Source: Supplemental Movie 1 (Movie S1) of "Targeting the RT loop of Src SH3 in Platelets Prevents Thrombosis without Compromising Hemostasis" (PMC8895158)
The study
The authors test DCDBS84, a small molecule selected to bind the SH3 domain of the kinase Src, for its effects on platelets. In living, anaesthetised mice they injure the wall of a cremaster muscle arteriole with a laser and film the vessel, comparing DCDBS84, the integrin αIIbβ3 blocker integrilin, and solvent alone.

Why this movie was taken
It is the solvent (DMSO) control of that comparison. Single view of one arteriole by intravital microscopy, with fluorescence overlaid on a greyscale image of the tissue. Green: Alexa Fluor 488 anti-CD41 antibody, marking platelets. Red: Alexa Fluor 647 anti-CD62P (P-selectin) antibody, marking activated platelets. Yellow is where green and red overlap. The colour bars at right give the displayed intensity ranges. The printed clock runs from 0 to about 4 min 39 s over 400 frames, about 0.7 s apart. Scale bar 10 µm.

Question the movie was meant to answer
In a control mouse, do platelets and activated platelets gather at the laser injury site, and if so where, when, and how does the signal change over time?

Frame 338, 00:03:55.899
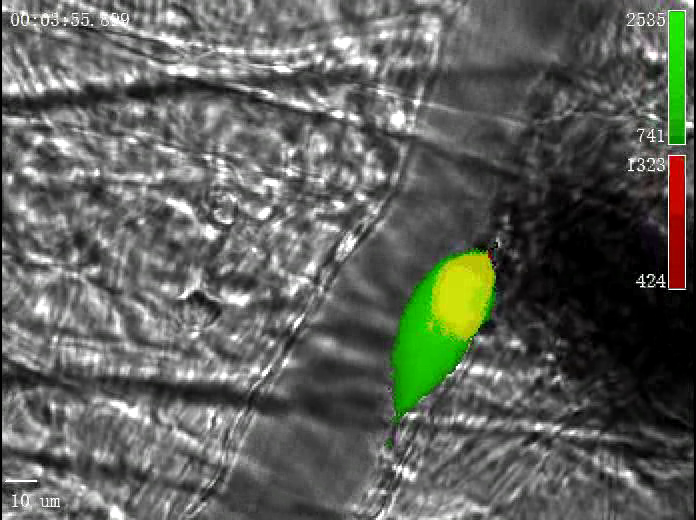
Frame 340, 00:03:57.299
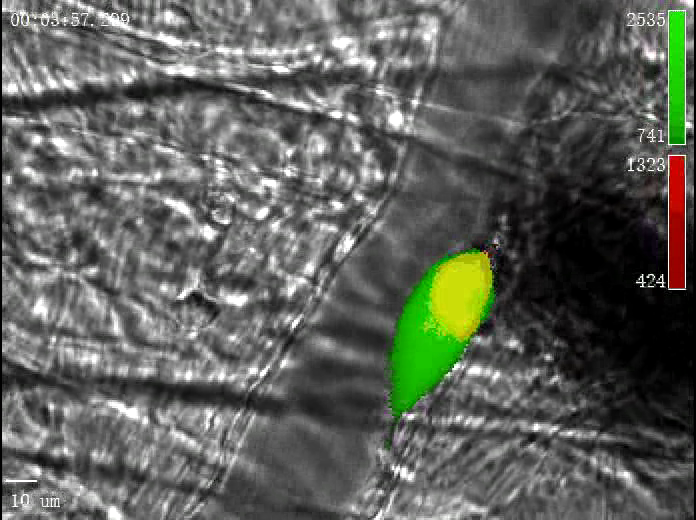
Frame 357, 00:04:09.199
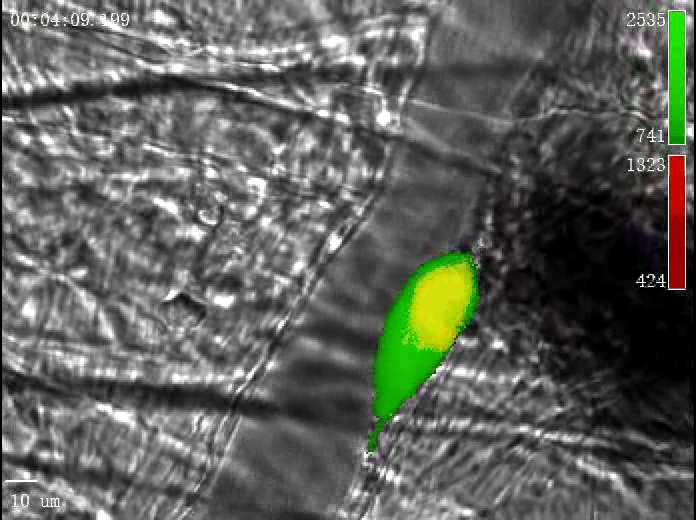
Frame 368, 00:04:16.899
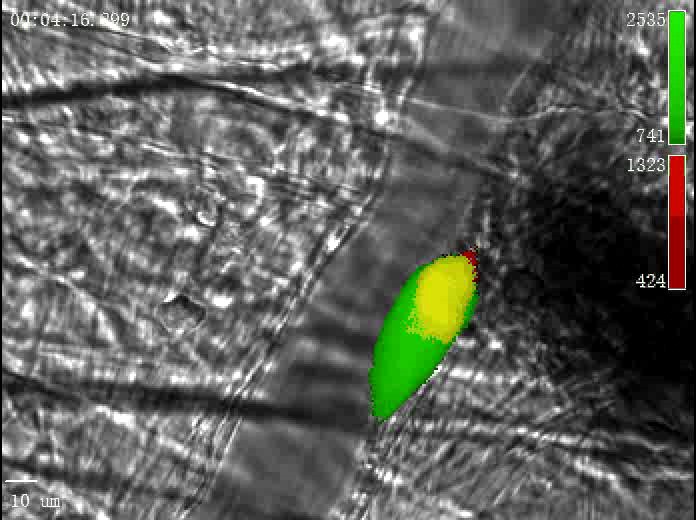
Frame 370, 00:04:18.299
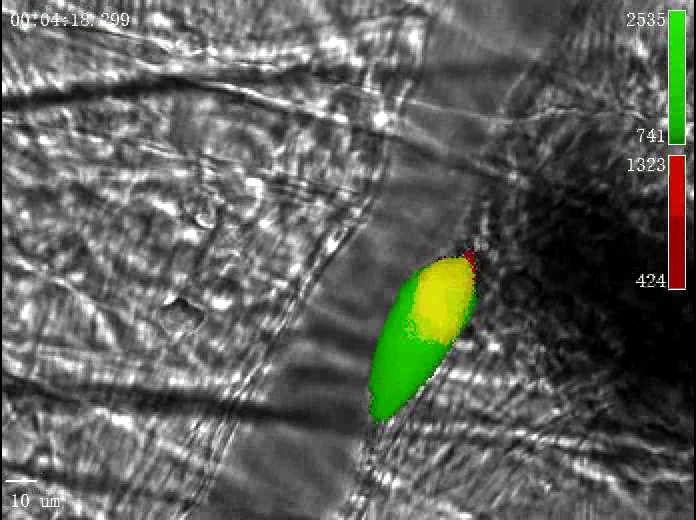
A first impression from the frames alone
P-selectin without CD41 persists on wall that the platelet mass seems to have vacated, and extends away from the tail. Seen: P-selectin without CD41 appears at the head's wall-side corner, persists through tissue shifts, and by the end is a narrow strip running slightly past the head, in line with the beaded wall outline. The CD41 head had earlier reached further along the wall and retreated by about 10 µm. Inference: platelet withdrawal may expose activated endothelium, or a thin degranulated platelet layer with CD41 below its floor (or αIIb lost or shed). The strip extends opposite to the tail, so if the tail points downstream it is not simply debris washed from the core. Known: stimulated endothelium releases P-selectin from Weibel-Palade bodies. Channel offset and refocusing remain serious alternatives.

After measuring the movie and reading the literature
Activation marker outlasts platelet marker at clot edge
In both of the two movies in which a clot formed, a rim on the vessel wall still showed the activation marker P-selectin after the platelet marker CD41 had fallen below the movie's display cut-off; whether that rim is platelets or vessel wall cannot be told.

What cannot be tested comes first: these are rendered movies, so CD41 below the cut-off, fixed channel offset and the cell type carrying P-selectin are out of reach.

In this control arteriole the platelet mass grows, then shrinks, while P-selectin spreads from the wall into its head. The first reader noticed a late red strip, P-selectin without visible CD41, at the wall-side corner of the head and asked whether platelets had withdrawn from activated wall.

The strip is real, but modest and late. At frame 400 it is about 3 by 10 µm and overshoots the CD41 head by about 2.5 µm. Appearances at frames 331, 333, 352 and 354 are artefacts: tissue jumped between non-simultaneous colour exposures, green moving 7-9.5 px while red moved 2-4. A lasting signal builds from about 343 and doubles at a tissue or focus shift at 380-382. In the still stretch 386-394 it persists, so motion is not the cause there.

With the tissue registered, all of the main strip had once lain under CD41 and 90% had been double positive; CD41 cover then fell from 99% at frame 300 to zero at 400 while red kept covering it. Registration is good after 370 (2-5 px) but earlier uncertainty exceeds the strip's width. The CD41 edge did retreat. Yet strip red also dimmed to the foot of its scale, and the green cut-off is high (741 against 424), so sub-threshold CD41 at a thinning core edge is the simplest reading. Projection means wall P-selectin seen through platelets would look the same, so the source is not settled.

A red-only rim appears in 2 of 2 thrombi. In S2 (DCDBS84) it reaches 42% of red area on both wall flanks, and no tested channel shift removes the late patches, although one removes the small early one. In S1 a 3.5-5 µm shift removes the strip. S2 also goes against me: only 55% and 74% of its two patches were ever double positive, and part of the larger one turned red only after the image dimmed and recovered. In S3 (integrilin) no thrombus forms and no red is seen at the wall despite a sensitive display, which weakly disfavours endothelium.

Figure 5c prints the red corner and flanks; Figures 5d and S6 plot totals only, and the passages read do not discuss it. A P-selectin core within a shrinking thrombus is known. What is left is a small rim in two thrombi, of untested cause, with about 15% for a truly CD41-negative layer.

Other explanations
1. Activated endothelium under or beside the platelets (about 18%). For: lies on the wall; in S2 red begins at the wall near frame 113, red-only from 122, on both flanks; up to 45% of the larger S2 patch never double positive. Against: S3 (1 movie), with red range 489-508, shows at most 24 red pixels in any frame, 0-8 after frame 28, none seen at the wall, while the same test finds green. Weak: gain and wound severity unknown, and platelet products may be needed.
2. Channel offset, refocusing or tilt (about 15% in S1). For: a rigid 11-16 px shift (3.5-5 µm) removes the whole late strip, 8.5-13 px removes 90%; area doubled at the 380-382 step. It also removes the small early S2 patch (frame 180: 4 px takes 48 to 4). Against: later S2 patches survive every shift up to 16 px per axis (frame 385: 396 of 576 px remain).
3. Sequential-channel motion: shown at 331, 333, 352, 354; excluded for 386-394.
4. True αIIb loss, shedding or internalisation on platelets (about 5%): untestable here.
5. Autofluorescence or trapped antibody in burnt wall (about 2%): not seen in S3, same limits.
Green bleaching may contribute in S2, where mean displayed green fell from about 190 to 160; mass thinning would do the same.

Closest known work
Nearest opened: PMC13004377 (passages). It says non-occlusive arterial thrombi grow, shrink and stabilise, cites in vivo data for a distinct P-selectin-positive core, and compares CD41 area with P-selectin area from videos. Same: core persists while CD41 area shrinks. Left as new: only a thin red-only rim on the wall, in two thrombi.
PMC7062866 (passages): procoagulant platelets with inactivated αIIbβ3 in separate microdomains; inactivation is not loss of CD41 staining.
PMC7176859 (passages): same laser model, dye-labelled thrombi, no two-colour overlap.
PMC6238268 (abstract only): drug-induced receptor internalisation.
PMC5576334 (listing only): β3 phosphorylation and thrombus stability.
PMC3591798 and PMC2193942, recalled leads, were not in the open collection. All 10 searches were used; none returned a paper showing CD41-negative P-selectin on the wall in this model, which is weak evidence given the search's reach.

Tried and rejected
Motion artefact: rejected for 386-394, accepted for spikes at 331, 333, 352 and 354. Strip as newly gained red beyond the clot: disfavoured in S1 (90% double positive before), not rejected for part of S2 (45% of the larger patch never double positive). Whole-mass bleaching: not supported in S1 (184-188 throughout 200-400), not excluded in S2. Rigid channel offset: cannot be rejected in S1; rejected as the whole cause of late S2 patches. First registration script failed and was rerun. Conversion of overlay colours to raw counts abandoned as not quantitative. S2 dims or defocuses around 340-372 and at 400, and its reference frame 385 follows recovery. My first draft said P-selectin was 'not unveiled by withdrawal'; withdrawn, because projection cannot show that.

